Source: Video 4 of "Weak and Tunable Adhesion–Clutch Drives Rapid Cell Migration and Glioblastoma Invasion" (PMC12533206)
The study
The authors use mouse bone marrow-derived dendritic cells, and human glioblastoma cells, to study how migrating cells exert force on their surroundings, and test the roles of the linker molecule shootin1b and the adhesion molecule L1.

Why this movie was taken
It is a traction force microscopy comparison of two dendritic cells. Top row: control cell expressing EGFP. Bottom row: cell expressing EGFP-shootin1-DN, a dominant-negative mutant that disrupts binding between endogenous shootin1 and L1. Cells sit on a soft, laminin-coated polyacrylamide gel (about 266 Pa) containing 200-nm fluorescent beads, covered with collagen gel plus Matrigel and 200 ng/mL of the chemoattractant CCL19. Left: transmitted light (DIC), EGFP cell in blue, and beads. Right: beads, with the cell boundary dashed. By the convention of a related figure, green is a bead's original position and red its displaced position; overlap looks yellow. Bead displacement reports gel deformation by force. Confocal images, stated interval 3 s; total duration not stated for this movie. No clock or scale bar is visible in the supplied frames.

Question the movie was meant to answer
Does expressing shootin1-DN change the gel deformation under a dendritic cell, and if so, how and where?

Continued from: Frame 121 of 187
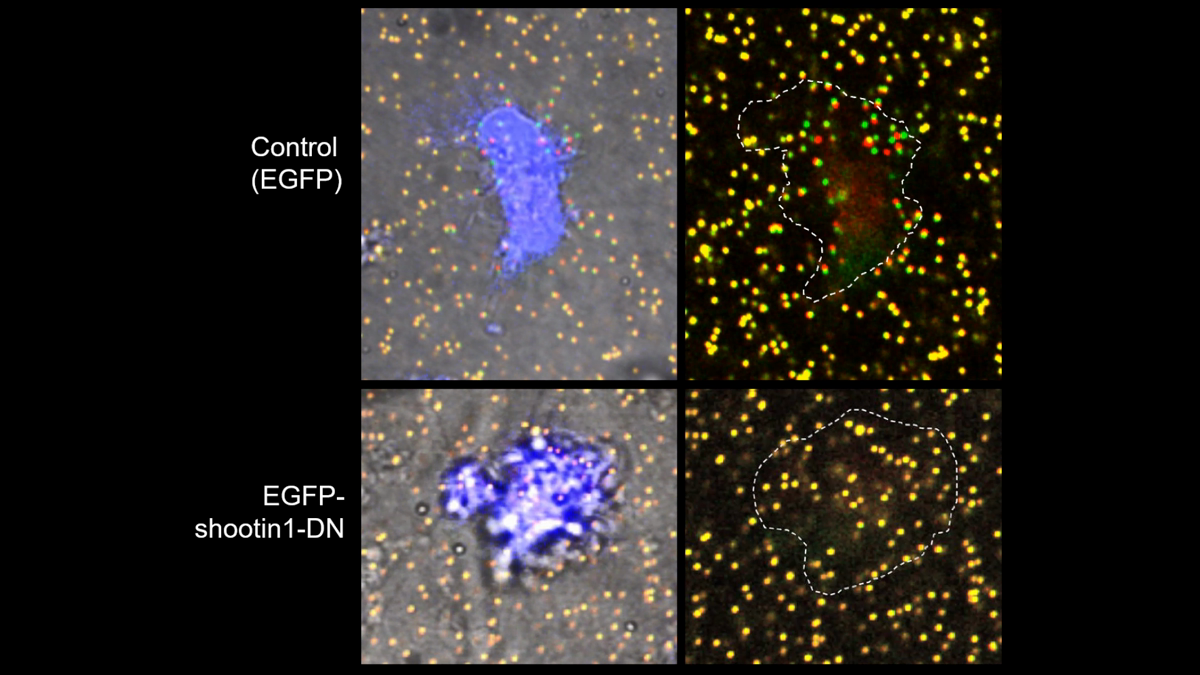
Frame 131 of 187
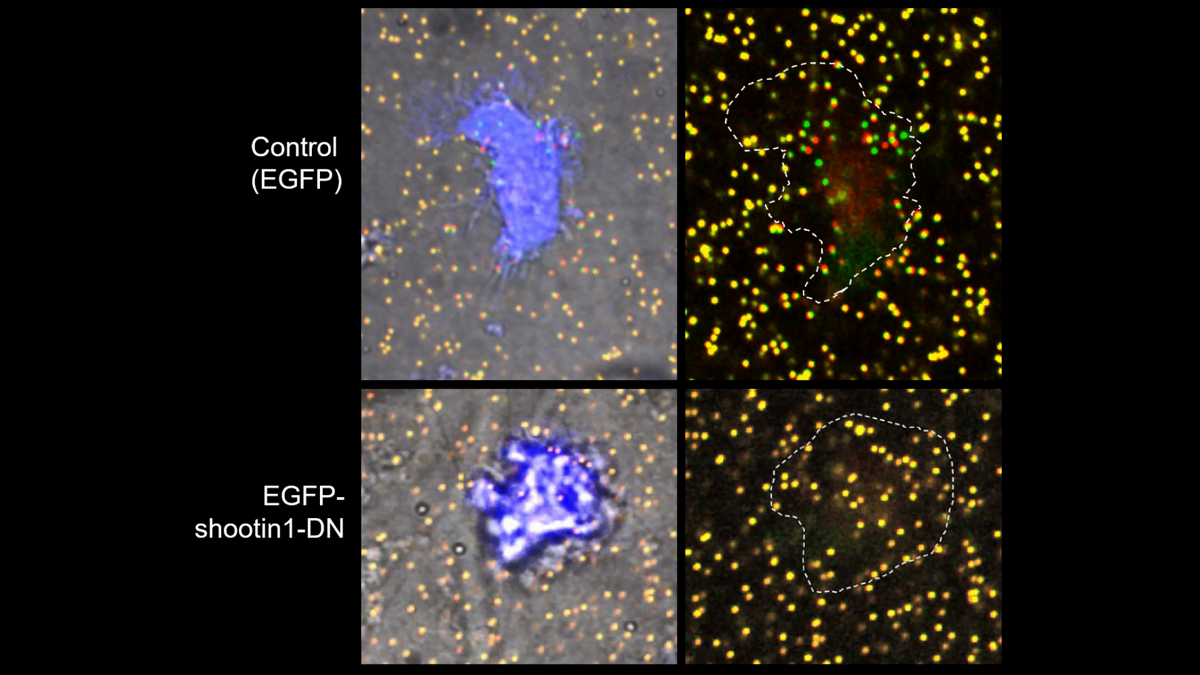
The control cell steers its body into the sideways sheet, with cytoplasm following the actin-rich margin. EGFP-filled cytoplasm slants into that corner while the fringe spreads further forward, and the opposite shoulder narrows to a small fringed ledge. Beads under the new sheet still largely overlap, yet those behind it and at the older shoulder stay displaced inward. The older grip therefore probably holds the cell while the new front explores. The rear edges forward, leaving several thin strands that look like retraction fibres, while the EGFP-containing tail tip stays put and falls further behind. That supports a stuck or severed remnant, and the gel around it is barely deformed.

The shootin1-DN cell steadily shrinks its side knob and withdraws the narrow projection at its lower margin, leaving a more compact, lobed outline with a small knob still distinct. Contractile retraction clearly works, yet the beads remain overlapped, so the cell's own motility machinery is active with little added force reaching the gel. Clutch slippage fits, with poor gel contact still possible.

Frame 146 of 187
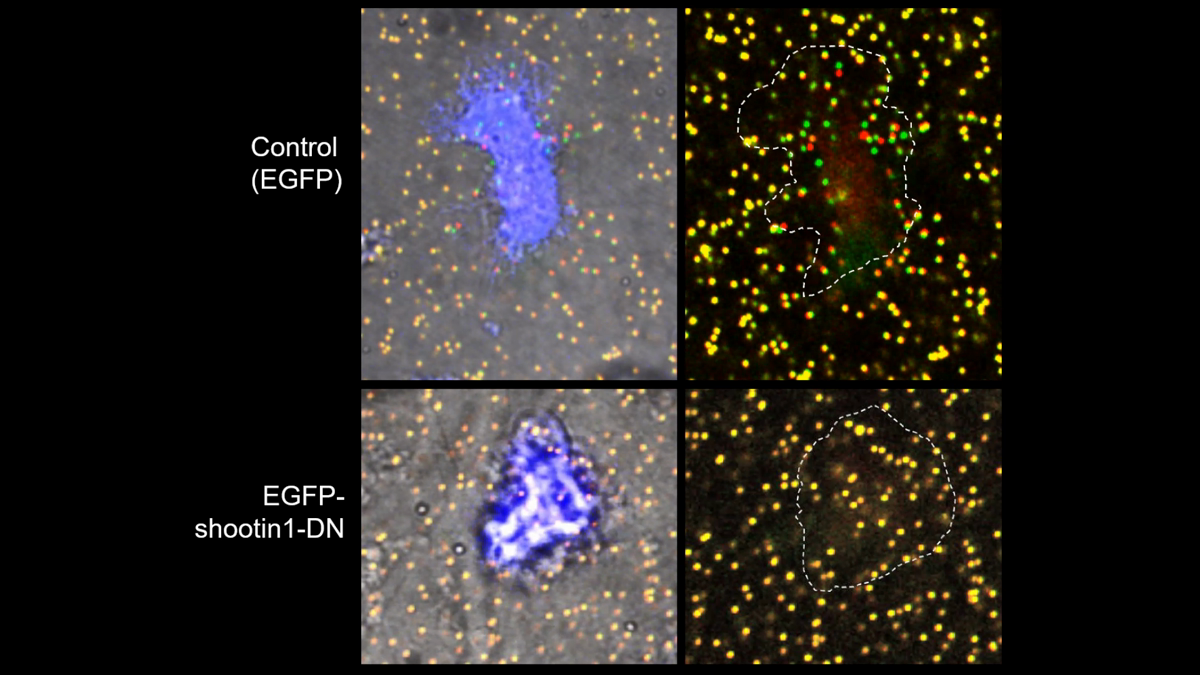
The control cell now pulls on the gel at its advancing front. Its fringe extends forward over a bead at the leading margin, and within about three acquisitions (nominally 10 s) that bead starts moving backward toward the cell body. Grip therefore follows protrusion closely here, as expected if actin flow engages laminin through the shootin1b-L1 clutch, though integrins could contribute. The few beads under or beside the sideways sheet still barely shift.

Meanwhile EGFP-filled cytoplasm briefly enters the older shoulder, forking the front, then withdraws so that the other branch dominates. As it leaves, the outer beads there start swinging forward while an inner group stays displaced, so the cell loses part of that grip with the branch. On the opposite flank, the bead released earlier is drawn in again beside fine strands. The rear creeps forward, trailing thin strands and leaving the tail remnant behind. Beads around the ground it has vacated now lie slightly outward of their starting positions, chiefly to either side. They probably recoil from a pull that the rear already exerted at the start, though elastic spread from the cell's other forces could contribute.

The shootin1-DN cell absorbs the rest of its side knob and extends a rounded lobe from its upper margin, becoming tapered. Its beads still overlap, even beneath the lobe, so a polarized-looking shape alone does not bring traction. Clutch slippage fits, but the lobe may not touch the gel.

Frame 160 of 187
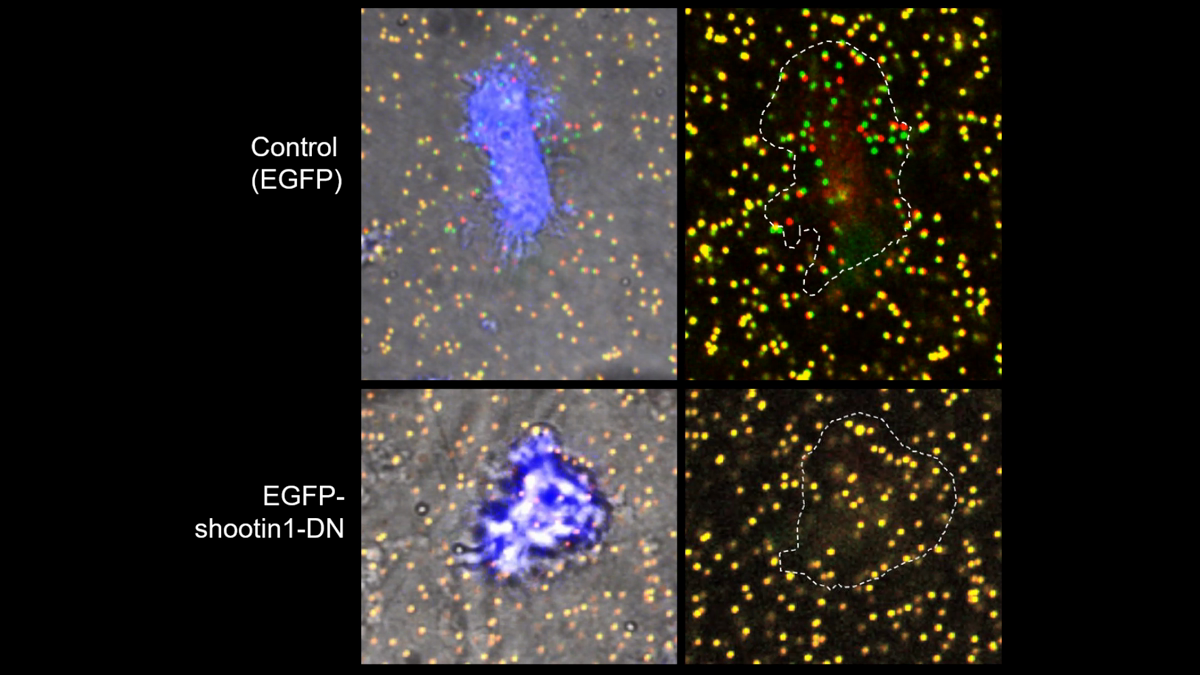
The control cell drops its sideways branch and realigns into a straight column, with its front edging onward and its narrowed rear following. EGFP-filled cytoplasm leaves the branch as its fringe retracts. A bead beneath the leading end is dragged about twice as far back toward the body as before, so grip on the advancing front is strengthening, consistent with actin flow through the shootin1b-L1 clutch.

At the older shoulder, several beads that had been pulled inward keep swinging toward the cell's front, some past their starting positions, now that the cell margin has left them behind. Release is the simplest reading: those starting positions probably already included a rearward pull, which the gel now gives back. Neighbouring protrusions pulling forward could also contribute. Beside the rear, the flank bead that had recoiled earlier is drawn further inward near fine strands, suggesting that some retraction fibres still bear load. Contraction could explain this without clutch-coupled flow.

The shootin1-DN cell crumples its upper lobe and extends thin projections from a lower corner, but its body moves little and beads remain overlapped. New protrusion again occurs without measurable added grip, though gel contact remains uncertain.

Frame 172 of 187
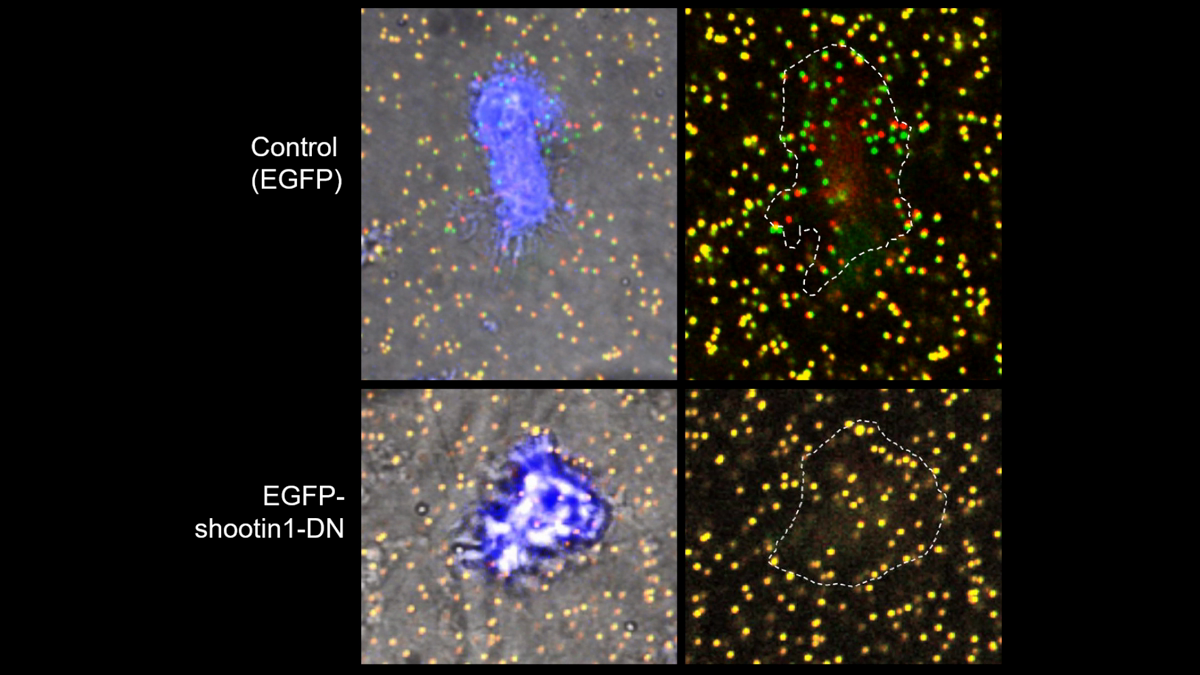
The control cell finishes straightening by drawing its side branch almost fully into the main column and contracting its rear, while its front holds position or pulls back slightly. As the rear edge shortens, thin strands remain stretched behind and beside it, probably retraction fibres still attached outside the cell. Beads beneath the front stay displaced backward, those at the older shoulder keep their forward shift, and the one near the rear strands stays pulled inward. The gel thus remains loaded even as a protrusion disappears, consistent with lasting shootin1b-L1 grip at the front and probably contractile tension on fibres at the rear.

The shootin1-DN cell lowers its upper lobe, draws in its opposite flank and extends its lower corner slightly, yet beads there remain overlapped. This persistent contrast supports clutch loss, though one cell per condition and uncertain gel contact limit that inference.

Both cells then look identical down to their fine edges, so this is probably a held closing image, not a pause in motility.

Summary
A migrating dendritic cell must connect its moving actin to the surroundings to pull itself forward. In the proposed clutch, shootin1b links rearward actin flow to L1, which grips laminin. I use frame numbers because no clock is visible and the opening and closing images are held; roughly 70 distinct images lie between, so about three and a half minutes if none of the 3-s images was skipped.

Beads are compared with the movie's own starting image: the original-position signal keeps a haze in the shape of the control cell's starting pose (frames 3–172). The movie therefore shows changes in traction, not total traction.

The control cell pulled beads further inward beneath its front (22–35), loaded several margins (47–75), released one flank (85), and drew cytoplasm and rear toward the gripped front (99). It explored sideways (121–131), loaded its advancing front, eased its older shoulder and reloaded the flank (146–160), then straightened, with net forward movement (172). Actomyosin contraction probably helped throughout.

The shootin1-DN cell kept extending, folding and withdrawing lobes. Its body ended about a third as far from its start as the control's, and it barely moved its beads.

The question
Partly. In these two cells, shootin1-DN expression goes with much weaker change in gel deformation. Control beads separate mainly beneath the front and its shoulders, mostly toward the cell body, with smaller shifts at flank and rear (35, 85, 131, 172). By the end, 18 of 46 tracked beads under or beside the control had shifted by more than about half a bead's apparent width, against 1 of 57 for shootin1-DN. Beads near the control moved more than twice as far as distant ones; those near the shootin1-DN cell moved no more than distant ones, although its edges stayed active.

This fits a slipping clutch. One cell per condition cannot establish causation, the mutant cell is more compact and may contact the gel poorly, and a steady pull present from the start would be invisible. That last limit matters: in the paper's movie of wild-type and shootin1b-knockout cells, beads are already split in the opening image, including a few under the compact knockout cell. A compact cell without shootin1b can therefore still deform the gel somewhat.

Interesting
1. Grip can follow protrusion quickly, or not at all. The forward fringe began dragging a bead backward within about three acquisitions of reaching it (130–137) and kept pulling to 160. The sideways sheet barely shifted the few beads under or beside it and was withdrawn (121–172), as was an earlier, weakly loaded flank protrusion (85–121). Protrusions may need anchorage to persist. Confidence is moderate; image actin, shootin1b and L1 alongside beads in many protrusions.

2. The control cell was probably already pulling at the start. Beads around ground vacated by the rear end up slightly outward of their starting positions (146–172), and older-shoulder beads swing forward, some past theirs (146–172), as if both regions were released. The movements are clear; elastic spread or forward pull from neighbouring protrusions could contribute. Record beads after removing the cell, and perturb myosin II or L1.

3. Grip at one spot can be lost and regained. The same flank bead was pulled in (47–80), recoiled within a few acquisitions (80–84), then was pulled in again near fine strands (143–172). The cell also leaves an EGFP-containing tail tip behind (99–172). I am fairly sure of both, unsure whether the tip is severed. Membrane labelling, three-dimensional imaging and fibre ablation could test continuity and tension.

